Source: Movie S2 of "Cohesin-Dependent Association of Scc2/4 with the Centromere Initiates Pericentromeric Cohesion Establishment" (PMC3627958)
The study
The authors work in budding yeast (Saccharomyces cerevisiae) and ask where and when cohesin, the ring complex that holds sister chromatids together, is loaded onto chromosomes. Loading needs the Scc2/4 complex. They combine chromatin immunoprecipitation, protein tethering, mass spectrometry and live imaging.

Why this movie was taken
It is one of four live-cell movies following Scc2 through parts of the cell cycle, in wild-type cells or in cells lacking the kinetochore protein Chl4. This one is listed as a wild-type cell going from metaphase to anaphase. Green is Scc2-GFP, the cohesin loader subunit; red is Mtw1-tdTomato, which marks kinetochores; overlap looks yellow or orange. Single merged panel, 18 frames, 106 by 86 pixels; neighbouring cells may be in view. No clock or scale bar is evident in the frames checked, and the frame interval is not given in the text available.

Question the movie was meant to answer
Where is Scc2 relative to the kinetochores as the cell divides, and does this change over time?

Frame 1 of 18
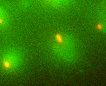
The central cell appears to be in metaphase, with its sister kinetochores bi-oriented and under tension on a short spindle: Mtw1 forms a short bar with two lobes instead of one round dot. In budding yeast, all 16 centromeres cluster near the spindle poles, each held by roughly one microtubule, so Mtw1, part of the MIND complex of the kinetochore, reports two sister clusters less than a micrometre or so apart at this stage. Cohesin rings enriched around the centromeres resist the pull until separase cleaves their Scc1 subunit at anaphase. Scc2, with Scc4, loads those rings, mainly from late G1 through S phase, and the movie asks whether the loader itself sits at kinetochores and whether it stays as sisters part.

Scc2-GFP already overlaps the Mtw1 bar, perhaps most strongly between its lobes, while a dimmer, diffuse pool beside it is probably nucleoplasmic or chromatin-associated Scc2. Background haze makes a weak kinetochore pool hard to measure. Neighbouring cells each show one compact Mtw1 cluster, with clear Scc2 overlap in one and relatively little in another; they may be at other cell-cycle stages, or their spindles may be viewed end-on. Overlap alone does not show active cohesin loading.

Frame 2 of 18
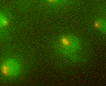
The central cell is still in metaphase: its two Mtw1 lobes remain close together with no clear lengthening, so sister centromeres are probably still held by cohesin against spindle pull. Scc2 still overlaps both lobes, most noticeably between and beside them.

The diffuse Scc2 now fills a rounder, better-defined area with the kinetochores at one edge. This supports a nuclear pool, since yeast spindle poles sit in the nuclear envelope and keep centromeres near the periphery. Scc2 is therefore spread through the nucleus as well as overlapping the kinetochores.

In the lower-left neighbour, the single Mtw1 cluster now resolves into two lobes along the nuclear edge. Its sister kinetochores may have just separated on a short bipolar spindle, or an existing spindle may have tilted into view. Its weaker Scc2 overlap does not show loader release, because signal and haze dropped across the field, as bleaching or a focus change would cause.

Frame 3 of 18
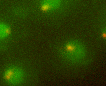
The central cell remains in metaphase, with no sign of anaphase separation. Its two Mtw1 lobes now merge into one compact focus with a faint shoulder, and their axis has turned. The short spindle has probably pivoted or tilted toward the viewer, shortening its projection; sister centromeres drawing transiently closer, or a focus change, could look similar. Scc2 still overlaps this focus, at about the same proportion to Mtw1 as in the first two frames (near one third in display units), while the rest of its signal fills the nucleus beside it.

The lower-left neighbour keeps two Mtw1 lobes, supporting a bipolar spindle rather than a chance shape in one frame. Their axis has swung slightly, but their spacing has not clearly grown, so cohesin probably still holds these sisters. Scc2 and Mtw1 have dimmed there together, leaving their ratio unchanged, so nothing suggests loader release. A cell now more fully in view at the top has a slightly elongated Mtw1 focus with strong Scc2 enrichment at its nuclear edge, probably another short spindle with the same peripheral arrangement. The cells' shared displacement is mostly field drift, not nuclear migration.

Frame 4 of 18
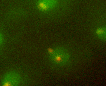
The central cell has probably entered anaphase: its single Mtw1 focus has become two distinct sister clusters, nearly three times as far apart as the lobes in frames 1 and 2. A tilted spindle turning back into view could explain resolving them, but less easily this wider spacing. Underneath, APC/C-Cdc20 would have triggered securin destruction, freeing separase to cleave Scc1 so the spindle can pull sister centromeres apart.

One cluster sits inside the nuclear Scc2 haze and the other at or just past its edge, where the Scc2 signal now forms a small protrusion, perhaps the nucleus beginning to stretch. Scc2 forms a distinct focus at the inner cluster, offset toward its sister, and also extends over the outer one. The outer focus is fainter, but so is its Mtw1, and the two clusters carry Scc2 in roughly similar proportion. The loader therefore largely stays with the kinetochores as sisters first part, with at most a modest reduction from metaphase.

The right-hand neighbour now shows clear Scc2 enrichment, although its Mtw1 is much dimmer and faintly split. Its Mtw1 was sharper when Scc2 looked scarce, so focus or cropping alone does not explain the earlier shortage. A different depth, or newly gathered loader, remains possible from this single frame.

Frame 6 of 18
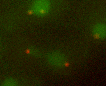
The central cell is now clearly in anaphase, confirming the earlier reading: its sister kinetochore clusters are about three and a half times farther apart than in frame 4. Almost all of that separation came in one jump into frame 5, as expected for fast spindle elongation, and it barely grew into frame 6. That pause covers only one interval, so it may be brief or partly due to tilt. In frame 5 one cluster lay well ahead of any visible Scc2 mass; by frame 6 a small patch has appeared behind it, while the main mass still trails the other. The nucleus is probably stretching into the second cell body with the centromeres leading.

Scc2 left both Mtw1 clusters, or fell to near the detection limit, during the jump itself: by frame 5 its excess relative to Mtw1 was less than half its frame 4 value, and it remains low. Both clusters stay compact and bright, so defocus is a poor explanation. Bleaching is too, because the top neighbour kept a strong Scc2 focus at the same moment. Loss of centromeric cohesin or tension may contribute, but this movie cannot test that.

The top neighbour has also separated its sister clusters, to about the central cell's frame 4 spacing. Its inner cluster keeps a distinct Scc2 focus above the nuclear haze, whereas the outer one has lost most of its share. Loss therefore seems to follow initial separation and need not be simultaneous at both sisters.

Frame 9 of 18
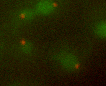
The top neighbour has now made the same fast anaphase jump. Its sister kinetochore clusters tripled their separation between frames 6 and 7 and then held steady, as its spindle elongated. Its remaining Scc2 focus disappeared in that same interval: the inner cluster's Scc2 excess fell by about three quarters while Scc2 in the nucleus beside it fell by less than a fifth. Bleaching alone therefore cannot explain the loss. The right-hand, undivided cell is a poor comparison, because its Mtw1 lay over the nucleus in frame 7 with no Scc2 excess above the haze and then left view or focus.

The top cell's outer cluster first ran ahead of the Scc2 haze, joined to it by a faint strand. A second Scc2 mass then filled in behind it, probably as nucleoplasm and trailing chromosome arms followed the centromeres, repeating the order seen in the central cell.

The central cell's spindle elongated further after its pause: its clusters moved another 45% or so apart into frame 7, were widest in frame 8, and remain nearly half again as far apart as in frame 6. Its two Scc2 masses moved apart too. The smaller one is now rounder, with no visible bridge to the larger, suggesting two nuclear lobes or nearly divided nuclei. Scc2 therefore stays nuclear without kinetochore enrichment.

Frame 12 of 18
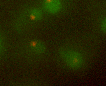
Late anaphase seems to be giving way to mitotic exit. The central cell's sister kinetochore clusters have come roughly a quarter closer, while its two Scc2 masses approached by only about 15%. About half of the change therefore lies within the larger nucleus, where Mtw1 moved from the leading tip to one side, then dimmed and projected over Scc2. In the smaller nucleus, Mtw1 also swung off the line joining the two nuclei in frames 10 and 11, then moved back toward its leading side. Spindle disassembly would remove the outward push and free each pole, with its attached centromeres, to swing around the nuclear edge. Tilt could also shorten the projection, and no microtubule marker is present to decide.

In the top cell, the broad Scc2 connection has thinned to a narrow gap between two rounder masses, consistent with nuclear division. Its Mtw1 clusters also no longer point directly apart.

Scc2 remains nuclear. Mtw1 looks slightly more mixed with Scc2 in places, but no distinct Scc2 focus has returned. In the central cell's larger nucleus the overlap is probably just haze above or below the cluster, so reloading at centromeres is not shown.

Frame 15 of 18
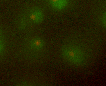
Mitotic exit now looks more likely, because the centromeres are moving independently around separate nuclei. The central cell's sister Mtw1 clusters have come about another fifth closer while its Scc2 masses stayed roughly the same distance apart, so tilt of a still-rigid spindle is a poorer explanation. Most of the change was one quick shift in the larger nucleus, where Mtw1 crossed from the far half to just past the middle, toward its sister. Spindle disassembly probably freed the pole, letting cytoplasmic microtubules swing it with its attached centromeres; in other work, repositioning of separated poles after spindle disassembly marks telophase to early G1 [PMC3679449]. In the smaller nucleus, Mtw1 now lies over the middle of the Scc2 signal, perhaps because the pole turned toward or away from the viewer.

The top cell's two Scc2 masses have moved farther apart with a clear gap, supporting completed nuclear division, and its lower Mtw1 cluster has swung along the nuclear edge.

Scc2 remains broadly nuclear and forms no focus matching Mtw1. The more mixed overlap fits nuclear haze and dimmer Mtw1, so renewed centromere recruitment is not shown.

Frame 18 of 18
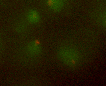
The separated nuclei still show no distinct return of Scc2 to kinetochores, while their centromeres keep moving around the nuclear periphery. In the central cell's larger nucleus, Mtw1 swung back to the side away from its sister in one frame interval and then stayed near there. The clusters are about 15% farther apart, yet the Scc2 masses have not separated, so this is not renewed spindle elongation. Freely pivoting poles after spindle disassembly fit best, although nuclear rotation could contribute.

In the smaller nucleus, Mtw1 moved from over the Scc2 signal to its edge and stayed bright with little overlap, strengthening the view that the earlier mixing was projection. The top cell's lower cluster now lies over its nucleus without a matching Scc2 focus; overlap in its upper nucleus remains ambiguous.

Overall, Scc2 overlaps kinetochores in metaphase, becomes undetectable there as anaphase proceeds, and remains nuclear. In other work, cohesin loading resumes mainly in late G1, probably after this movie ends.

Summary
Cohesin holds sister centromeres together against spindle pull until separase cuts it; Scc2, with Scc4, loads cohesin earlier in the cycle. With no known frame interval, times are frame numbers. In frames 1–3 the central cell was in metaphase: its paired Mtw1 lobes stayed close, merging in frame 3 probably through spindle tilt. Scc2 was enriched on and between them and also filled the nucleus. Sister clusters were nearly three times farther apart by frame 4, implying cohesin cleavage, yet still carried Scc2. They jumped far apart in frame 5, and the Scc2 foci fell to near the detection limit in that same interval. After a brief pause, separation grew again to a maximum in frame 8. Nuclear Scc2 followed each cluster. The top cell repeated this sequence later: clear separation by frame 6, fast jump and loss of its last Scc2 focus in frame 7. The central cell's Scc2 masses looked separate by frame 9, and the top cell's by frames 12–15. From about frame 10 the centromeres shifted around these nuclei, probably because spindles had disassembled at mitotic exit. No distinct Scc2 focus returned to the kinetochores.

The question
Scc2 overlaps kinetochores in metaphase (frames 1–3) and this changes with time. Overlap is largely retained as sisters begin to separate (frame 4) and is lost, or nearly so, on well-separated clusters (frame 5 onward). The top cell supports the order: strong foci in frame 5, one remaining in frame 6, and none in frame 7. Its foci persisted while the central cell's were gone, so bleaching does not explain the loss. Scc2 stays nuclear throughout, and frames 12–18 show no clear return to kinetochores.

The movie answers the question partly. The direction of change is clear, but nuclear haze, dimming, focus and one merged panel prevent measurement of a weak remaining pool. Few cells are followed, and overlap cannot show loading activity.

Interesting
1. Scc2 loss lags initial sister separation and coincides with the fast jump (central cell, frames 4–5; top cell, frames 6–7). In the top cell the outer sister lost most of its Scc2 one frame before the inner one. Cohesin cleavage may therefore not release Scc2 at once; lost tension or falling Cdk activity could contribute. Confidence is moderate. Test with faster z-stacks, inducible Scc1 cleavage during a metaphase arrest, and Cdk inhibition.

2. Nuclear Scc2 follows the leading centromeres late and unequally: in both cells one cluster runs ahead and a second Scc2 mass fills in a frame later. The central cell's second mass is faint and elongated in frame 6 but brighter, rounder and only slightly larger by frame 18. Nucleoplasm and chromosome arms may follow the centromeres, with later import adding Scc2; focus may contribute. The unevenness is fairly clear; its cause is uncertain. Test with histone and free nuclear markers, plus photobleaching of one nucleus.

3. Late centromeres shift within both of the central cell's nuclei (frames 10–18), largely without matching movement of the Scc2 masses. Poles may pivot under cytoplasmic microtubules, or whole nuclei may rotate. Confidence is moderate. Test with tubulin, pole and nuclear-envelope markers, and dynein mutants.

